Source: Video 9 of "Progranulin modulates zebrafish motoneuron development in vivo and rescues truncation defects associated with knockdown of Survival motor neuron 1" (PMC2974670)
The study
The authors use antisense morpholinos and injected mRNA in zebrafish embryos to ask what the secreted growth factor progranulin does in motoneuron development, and whether it interacts with other genes that act in motoneurons. One of these is smn1; mutations in human SMN1 cause spinal muscular atrophy.

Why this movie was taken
It belongs to a set of touch-response and swimming tests made at 48 h (hours post fertilisation in the caption; hours post injection in the text). The frames are labelled "smn1 Knockdown". The methods give 9 ng of two smn1 morpholinos together, injected into the yolk at the 1- to 2-cell stage. Companion movies show wild-type embryos and smn1 knockdown embryos co-injected with zebrafish or human progranulin mRNA. Single greyscale view, no fluorescent marker; three embryos are in the field in the first frame. Frame interval and scale are not stated, and no clock is printed.

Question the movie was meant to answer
How do smn1 knockdown embryos respond to touch, and do they swim, and if so how?

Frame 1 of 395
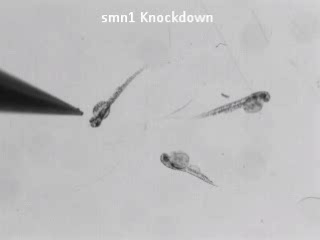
Three two-day-old zebrafish embryos lie at rest, and the test is whether a touch can still travel through their sensory and motor circuits to become swimming. Normally, at this age, Rohon-Beard neurons in the trunk or trigeminal neurons in the head detect touch and excite hindbrain reticulospinal cells, including the Mauthner neurons, and spinal interneurons. Motoneurons then release acetylcholine onto the segmented axial muscle; a strong bend turns the body away, and alternating left-right contractions drive it off.

Smn helps assemble the ribonucleoproteins used in splicing and probably also supports RNA handling in axons. In other zebrafish work, its knockdown leaves motor axons short or abnormally branched, so the motor output is the likely weak link, though general delay or morpholino toxicity could also impair movement.

Before any visible response, each embryo has a pigmented head and eyes, a large remaining yolk and an extended trunk and tail, so gross body form is largely in place; the one below the other two looks shorter, which may be tilt or milder growth. The probe tip sits just beside the head and yolk of the nearest embryo, without clear contact. Stillness alone says little, since healthy embryos also rest between stimuli, and motor axons cannot be seen here.

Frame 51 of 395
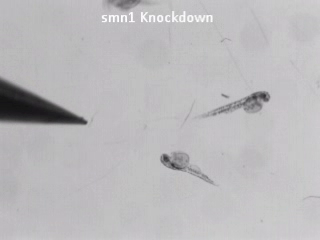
The touched embryo escapes and swims, so in this animal sensory input still reaches working motoneurons and axial muscle. The tip overlaps its head for a while with the body motionless, probably because firm contact came late or the touch stayed below threshold. The embryo then reverses heading and moves away head first, its tail blurred into a fan, as expected if repeated left-right contractions follow the initial turn. It next veers and reaches the edge of the field, still blurred.

Smn loss has therefore not abolished neuromuscular transmission here. Maternal Smn or incomplete knockdown may leave enough motor axons reaching muscle, and even shortened or misbranched axons could support some swimming. The curved path might reflect uneven left-right drive, but healthy embryos also turn, and the sampled frames do not resolve individual tail beats. The other two embryos stay still, but they have not been touched, so their responsiveness remains untested.

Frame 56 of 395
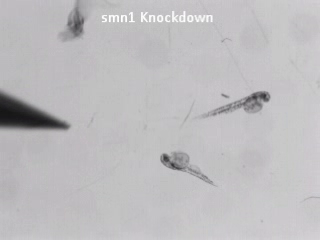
The touched embryo keeps swimming while the probe withdraws, so its spinal rhythm-generating circuit is probably sustaining the bout, as touch-evoked swimming in zebrafish outlasts a brief stimulus. It curves back into the field with its head leading and swings from running along the edge to heading inward, its tail still blurred. Motoneurons and axial muscle are therefore still delivering force well after the first escape bend, which argues against rapid failure of transmission in this animal.

The continued turn makes a looping path more convincing than the earlier veer alone. Uneven motor innervation of the two sides could cause it, but so could a normal steering turn, a dish wall outside the field, or imbalance from the heavy yolk. Successive images repeat in pairs, so the left-right beats cannot be counted or compared. The two untouched embryos remain still, showing no obvious response to their neighbour's movement.

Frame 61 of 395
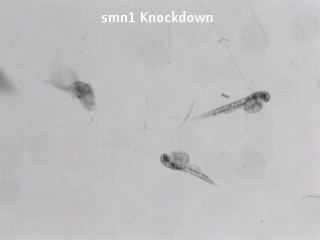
The touched embryo's spinal circuit is still driving the swim, and this stretch gives the best sign yet that both sides of the trunk contribute. As the body heads back into the field, the blurred tail opens into a V whose two denser edges lie on either side of the body axis, where a beating tail would slow and reverse. That fits motoneurons on each side exciting their own muscle in turn, probably under reciprocal inhibition by commissural interneurons. Blending of successive images could add to the doubling, so beat rate and left-right strength remain unmeasured.

The head also swings from side to side while the body keeps advancing. This could be recoil from large tail bends in a short, yolk-heavy embryo, so some of the turning I considered as uneven innervation may be ordinary yaw. One-sided paralysis now looks unlikely, though milder asymmetry does not. The probe has almost left the field, and the two untouched embryos remain still.

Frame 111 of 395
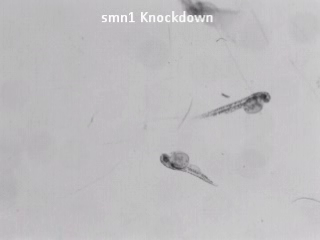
The touched embryo's spinal circuit sustains a long swim, but the animal now circles instead of escaping along a steady line. It crosses open water, swings its head around and leaves the field, then what is presumably the same embryo re-enters and repeats much the same loop, turning in the same direction, its tail still blurred. My earlier suggestion that much of the turning was ordinary yaw now looks too weak, because yaw should largely cancel from beat to beat.

A persistent bias could come from unequal motor axon reach or muscle recruitment on the two sides, as misbranched axons might produce. A bent body axis, poor vestibular balance or rolling over the heavy yolk could do the same, and a wall may guide the turns outside the field. Propulsion persists, so the deficit here looks more like steering than paralysis.

The swimmer passes across one resting embryo, which stays put; the two may be at different depths, so this is no clear touch test.

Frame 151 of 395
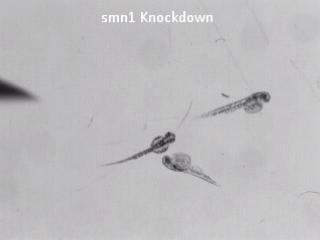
The touched embryo ends its bout after completing another turn in the same direction, so its locomotor network can sustain swimming and then shut off. Propulsion is already running down before the stop: its tail still beats in a wide fan, but it now covers about a quarter of a body length per distinct image, against about two fifths on the loop before. It then reaches its neighbour's head and within a few images lies still and almost straight. Decaying excitatory drive to the spinal rhythm generator fits this slowing, and so would tiring muscle or synapses. Head contact may have supplied the final stop: in *Xenopus* tadpoles, pressure on the head excites trigeminal neurons that recruit GABAergic inhibition of the swimming circuit [PMC8699619].

At rest it is upright, with yolk visible on both sides of the trunk. This makes a marked fixed bend or constant rolling less likely causes of the circling, leaving unequal motor drive, imbalance while swimming or a wall.

The neighbour is displaced slightly without an evident escape, probably pushed by contact or water. That could mean a subthreshold stimulus or reduced responsiveness. The probe is returning, but has not touched any embryo.

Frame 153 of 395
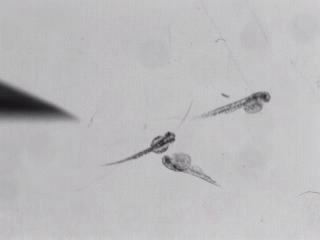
All three embryos stay at rest as the probe advances toward the group, so their motor circuits are producing no visible movement. The gap between the tip and the nearest tail is still clear, which means touch neurons have not been contacted and this stillness says nothing about how well they or the motoneurons work. A visual reaction is not expected either: in other zebrafish work, retinal axons are only starting to reach the tectum at about two days, and visual startle appears roughly a day later. Water pushed by the probe could in principle excite mechanosensory cells, but any such stimulus has not triggered a bend.

The earlier swimmer remains upright and nearly straight, with no renewed beating, so its bout still looks finished, though two frames are too short to separate a normal rest from fatigue. A second touch to this animal would help decide between them.

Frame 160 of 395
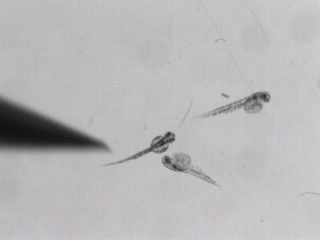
All three embryos stay at rest, so spinal motor output remains too low to move the body, and no new response has begun. The probe tip has advanced close to the earlier swimmer's tail but does not overlap it, and the tail is neither dented nor pushed aside, so there is still no evidence of contact and this stillness is not a failed response. The water stirred by the nearing probe has not evoked a bend either. That is weak evidence of a deficit, because lateral line hair cells are only beginning to mature at this age.

The approach from behind sets up a different test from the first touch at the head. Contact with the tail should excite Rohon-Beard neurons rather than trigeminal ones and, in other zebrafish work, tends to evoke forward swimming with a smaller initial turn. If this animal swims again, fatigue becomes less likely; if it circles the same way, a lasting motor or balance bias becomes more likely.

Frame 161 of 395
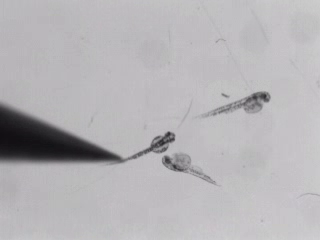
The earlier swimmer's motor circuit remains quiet as the probe reaches its tail, the first moment at which touch neurons in the tail could plausibly be excited. The tip now overlaps the tail partway along, well short of the yolk, but the trunk and head have not moved and the tail is not clearly bent or pushed aside. The probe may therefore still lie above the skin, or be resting too lightly to bring Rohon-Beard endings to threshold.

Even with true contact, one frame is too soon to call this a failed response. In other zebrafish work, touch-evoked bends begin within tens of milliseconds, and the frame interval here is unknown, so the signal could still be passing through spinal interneurons to motoneurons. At the first touch, too, this animal lay still under the overlapping tip before escaping. Neither neighbour moves, and neither is touched.

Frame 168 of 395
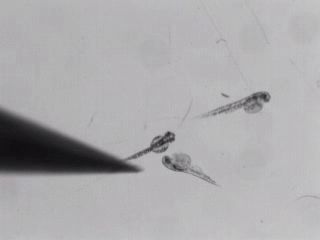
The earlier swimmer's motor circuit stays silent as the probe crosses its tail, but this probably reflects a missing stimulus more than failed transmission. The tip slides over the tail and out past its far side, yet the visible trunk, yolk and head keep their exact position. A small, unanchored embryo should be pushed or pivoted by firm contact, so the probe is most likely passing above the skin without bringing Rohon-Beard endings to threshold.

If it did brush the tail, a raised threshold or depressed synapses after the long bout could explain the lack of response, as could weak motor output, though the earlier vigorous swim argues against a fixed motor block. The probe hides the tail end, so a small local twitch there could be missed.

My expectation of a tail-touch test may have been wrong: the tip now points toward the neighbour's head, still separated by a clear gap, and that embryo remains untested and at rest.

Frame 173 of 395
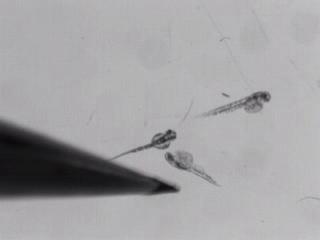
Neither nearby embryo escapes as the probe sweeps between them, so any touch input has not been turned into visible motor output. The tip first blurs over the earlier swimmer's trunk and then over the neighbour's head, and ends sharp just beyond both, near the neighbour's trunk. The blur fits a tip lying above the plane of the embryos, supporting my view that the tail crossing missed the skin. The probe has now probably come down to their level.

Both animals shift slightly: the earlier swimmer pivots and its tail takes a gentle curve, while the neighbour's head end moves away from the tip. Neither shows a strong bend or a beating fan, so water flow or a light push explains this better than motoneuron-driven contraction, though a weak twitch cannot be excluded.

If the probe did graze the neighbour's head, trigeminal input may have stayed below threshold. Clear contact would be needed to call it unresponsive. The third embryo remains at rest and untouched.

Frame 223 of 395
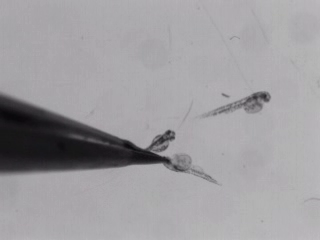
The neighbour remains at rest under its first convincing candidate head touch, so any trigeminal input has not recruited a visible escape. The probe draws back from beside its trunk and settles against its head, then stays there over many frames. The embryo shifts only slightly, and its exposed trunk and tail neither coil nor beat.

Normally, adequate head touch would drive hindbrain reticulospinal cells, then motoneurons and a fast body bend. Silence could reflect weaker motor output in this shorter-looking embryo, since morpholino dose and severity vary between siblings, but the block could equally lie in sensation or central relay. A steady, gentle contact may also be a poor stimulus because rapidly adapting touch neurons respond best to its onset; the first embryo likewise paused under the tip before escaping.

The earlier swimmer makes no new swim, although the shaft bends its tail more and more against one side and the tail then crosses to the other side between two images. That fits elastic release as the tail slips under the shaft, though a single motoneuron-driven flick cannot be excluded. The third embryo stays still and untouched.

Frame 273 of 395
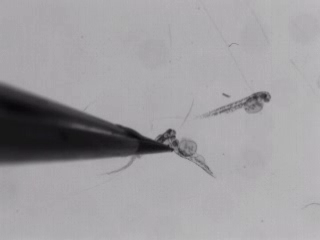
The neighbour now responds to touch: its sensory pathway can recruit motoneurons and muscle. Repeated probing at the head first only swings the body around; then the whole animal, tail included, blurs while the tip stays sharp and almost in place, which fits active contraction better than a push. The response is brief. The embryo moves only about a third of its body length, comes up against the earlier swimmer's head with its tail curled into a hook, then straightens and lies still. The returning tip evokes no second visible bout.

A bend or a few beats without sustained swimming could reflect motor axons that recruit too little muscle. However, this embryo lies on its side with a short body, so malformation, delay or toxicity could equally waste its thrust.

The earlier swimmer's motor circuit probably fires again too, soon after its neighbour bumps its head. Its tail appears on both sides of the shaft within single images, with a blurred trunk, even when the tip is sharp, which fits left-right sweeps better than simple displacement. It does not swim off, perhaps because the output is brief or because the shaft and neighbour hold it. The untouched third embryo stays still.

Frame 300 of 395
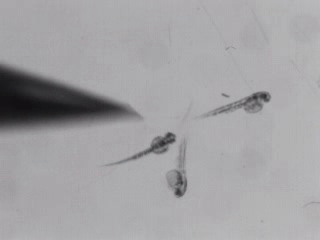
The neighbour mounts a second touch response, so its head-touch pathway can be recruited again, but the motor output yields mostly a turn. After lying still under the tip, it curves its tail, then blurs along its whole body as it swings through well over a right angle. With its head now away from the probe it blurs once more and edges forward head first, so that its body has shifted by about half its length in all; its tail is still doubled at the end, so it has not quite come to rest.

That sequence fits an escape bend followed by a very weak swimming phase. Poor motor axon reach could limit muscle force, as could a weak spinal rhythm, while lying on its side would also waste thrust. The trunk now looks fairly straight, making a fixed bend a less likely cause, though the embryo still appears short.

The earlier swimmer stays put even with the tip over its head. Once uncovered, it lies upright with its tail straightened, so the curve was temporary; habituation, fatigue or weak contact could explain its failure to swim. The third embryo remains at rest and untouched.

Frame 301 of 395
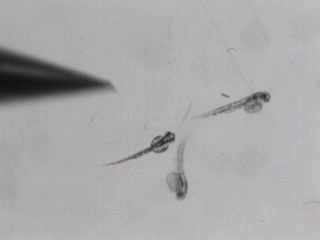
The neighbour's motor circuit is still active, or fires again, as the probe withdraws. Its nearly straight trunk and tail take on a shallow curve, and its head, yolk and trunk blur while the other two embryos stay sharp. Water stirred by the retreating probe is a less likely cause, because the earlier swimmer lies closer to the tip and barely shifts.

Motoneurons are therefore probably still recruiting axial muscle without contact at this moment, perhaps as a trailing beat of the touch response, though a spontaneous twitch or passive settling is possible. The embryo advances only slightly, so its weak swimming may reflect poor conversion of activity into thrust as well as a rhythm that is weak. Weak muscle recruitment and its side-lying posture both remain plausible, and one frame cannot show alternating beats. The third embryo stays at rest and untouched.

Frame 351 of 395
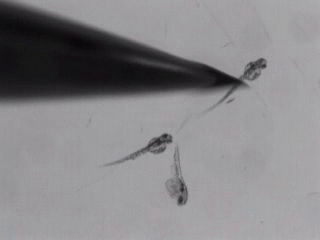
The third embryo answers its first touch with a fast, active escape that carries it only a short way. It lies on its side and barely moves while the probe closes on its head; once the tip overlaps the head its tail looks doubled, as if starting to bend. Head, yolk and tail then blur together and the body crosses to the other side of the shaft, while the tip stays sharp and almost in place, so axial muscle rather than a push moves it. Over the next images the head points one way and then swings well over to the other, which fits contractions on both sides of the trunk.

Trigeminal input has therefore probably recruited reticulospinal cells and motoneurons. The reaction lasts only a few distinct images: the embryo ends less than half a body length from where it began, facing nearly its original direction, upright with yolk on both sides and a shallow curve left in its tail. Either the spinal rhythm ends early or the muscle yields little thrust. As the probe starts to withdraw, its tip passes over the trunk and could add a little drag.

The neighbour soon falls still after its last movement, consistent with a short trailing response rather than a sustained bout. The earlier swimmer stays at rest.

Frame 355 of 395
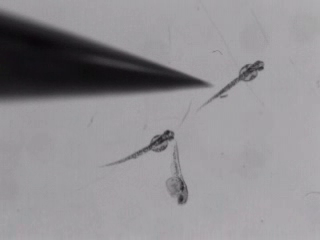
The third embryo's brief escape gives way to rest instead of sustained swimming: as the probe withdraws from its trunk, the shallow tail curve relaxes and the body lies almost straight and upright, with yolk on both sides. The straightening is probably axial muscle relaxing after its last contraction, helped perhaps by the trunk springing back once the probe and the water it drags let go. Drag does contribute a little here, because the embryo slips slightly backward toward the retreating tip, a nearby particle moves with it, and the earlier swimmer shifts a little too. No blurred fan or forward advance marks motoneuron-driven beating.

This embryo, like the neighbour, has turned touch into a fast reaction without a long bout, perhaps because muscle recruitment or the spinal rhythm is weak. Its straight, upright rest makes a fixed bend or an inability to hold posture less likely reasons. A second touch is needed to see whether it can swim further. The neighbour remains at rest.

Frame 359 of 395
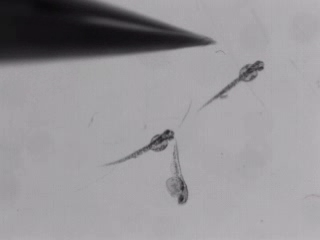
The third embryo's motor circuit stays quiet, so its brief escape has not been followed by a delayed swim bout. The trunk stays almost straight and upright, with no blurred fan or advance. In other zebrafish work, swimming follows the escape bend almost at once, so a late bout from that touch now looks unlikely. The contractions of the escape were not followed by sustained rhythmic drive to the motoneurons.

The probe sweeps quickly away from beside the tail and stops short of the embryo, blurring as it goes, while the body barely shifts. Stirred water at this distance is therefore too weak to move the animal, which agrees with its earlier escape being muscle-driven. A clear gap means this stillness is not another failed touch response. The other two embryos also remain at rest.

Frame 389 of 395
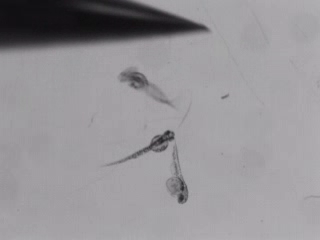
The third embryo again turns a touch into propulsion, and this time travels further, so its motor output is not fixed at the small escape it gave before. It stays still while the tip lies over its yolk and behind the head, then, as the tip slides onto the head, its tail sweeps into a blurred curl, as expected of a one-sided axial contraction. It then leaves the probe behind, travels more than a body length and reorients through more than a right angle. The particle beside its tail stays in place, which rules against drag or stirred water.

As the probe withdraws, head and tail remain blurred, so motoneurons are probably still driving left-right beats, though individual beats are unresolved. The larger response could come from stronger trigeminal input at this touch, or from its upright posture turning the same beats into more thrust than when it lay on its side. Bout length and steering remain open. Neither of the other embryos responds.

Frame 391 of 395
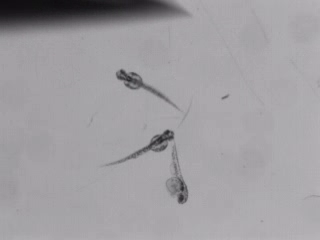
The third embryo's spinal circuit has nearly stopped driving the swim, ending this bout after a turn and a short advance. Its blurred head and tail give way to a sharp head and yolk, almost where they were, with a shallow, still slightly soft curve left in the tail. An embryo this small has little momentum against drag, so progress should end nearly as soon as the beats do.

Nothing visible touches its head, so contact-evoked inhibition, which I considered for the first swimmer, is not needed here. Excitatory drive to the rhythm generator probably decayed early. A weak spinal rhythm or weak muscle recruitment remains possible: the embryo can swim, but far more briefly than the first animal, which fits uneven knockdown between siblings or a weaker stimulus. Brevity alone does not prove a deficit, because in the companion wild-type film one touched embryo also stopped after about one body length. Its upright posture makes a fixed body defect a poor explanation. The other two embryos stay at rest.

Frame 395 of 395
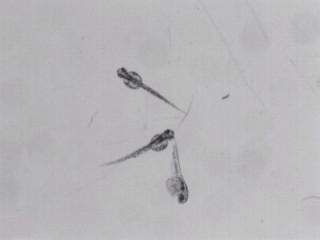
The third embryo completes its bout: a shallow trunk curve relaxes as the probe leaves, and the body then stays sharp and straight. Head and tail shift in opposition around a nearly fixed yolk, without advance, which fits axial muscle relaxing after a last weak contraction, or the trunk springing back. Stirred water could contribute, though the other two embryos barely move.

All three embryos have now shown touch-evoked movement, so this knockdown has not caused complete paralysis or blocked the path from touch to motoneurons. Output differs: one embryo circled in a long bout, the side-lying one turned with little thrust, and this one gave a small escape and then a short swim. Uneven loss of motor axon reach could explain that range, but so could differences in stimulus, posture or general toxicity. Comparison with control embryos is needed to judge the deficit.

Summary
Touch neurons in the head excite hindbrain and spinal circuits, whose motoneurons drive the axial muscle; an escape bend then turns into alternating beats. In these two-day-old smn1 knockdown embryos that pathway still works, but its output varies. No clock is printed, so times are frame numbers.

The first embryo escapes after a delay under the probe (37), swims in repeated loops in one direction, slows by about two fifths on the last loop, and stops at its neighbour's head (137-141). Later it probably sweeps its tail beside the shaft (261-265), but does not swim off again. The second, side-lying and short, stays still at first (to 223), then gives a brief response (253-260) and a turn with weak forward movement (287-302). The third answers its first touch with a fast escape that moves it less than half a body length (345-351), and a later touch with a turn and swim of rather more than one body length (379-391), then rests.

Smn loss probably acts by impairing motor axons, but neither axons nor Smn levels can be seen here.

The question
The movie answers this partly. All three embryos move actively when touched, so knockdown has not abolished the touch response, but swimming is inconsistent. One swims vigorously but in circles (37-141). One turns with little forward progress (253-302). One makes two short escapes, the second travelling further (345-391). None is seen to make a sustained, straight escape.

In the companion wild-type film, four of five touches send the embryo out of the field within a few images and none returns in a loop; the fifth ends after about one body length. With smn1 knockdown plus zebrafish progranulin mRNA, three of five touches carry an embryo to or past the field edge. That fits impaired locomotion rather than paralysis here. The movie cannot show that motoneurons are the cause, and numbers are small, contact is uneven, and time and scale are not given; a short bout alone can also occur in wild type.

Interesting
First, the first embryo keeps circling in one direction, yet rests upright and nearly straight. Motor drive may be unequal between its two sides, or balance may fail during swimming. I am moderately sure of the bias and unsure of its cause, since a wall could guide the turns. High-speed filming in a wide dish, then staining motor axons and checking otoliths in the same embryo, would test this.

Second, embryos often lie still under the probe before responding, and smaller and larger responses occur in the same animal. Wild-type embryos in the companion film also lie still under the tip, so this pause alone is poor evidence of a raised touch threshold; confidence in any sensory deficit is low. Calibrated water jets or filaments, with recordings from touch neurons and motoneurons, would separate sensory from motor failure.

Third, severity differs between siblings, and the weakest swimmer lies on its side and measures about an eighth shorter than the third embryo in the same posture. This may reflect uneven Smn loss or general toxicity. I am fairly sure of the difference in performance, less sure that the short body is a defect and not tilt. Measuring Smn, body length and motor axons per embryo, with smn1 mRNA rescue, would help.

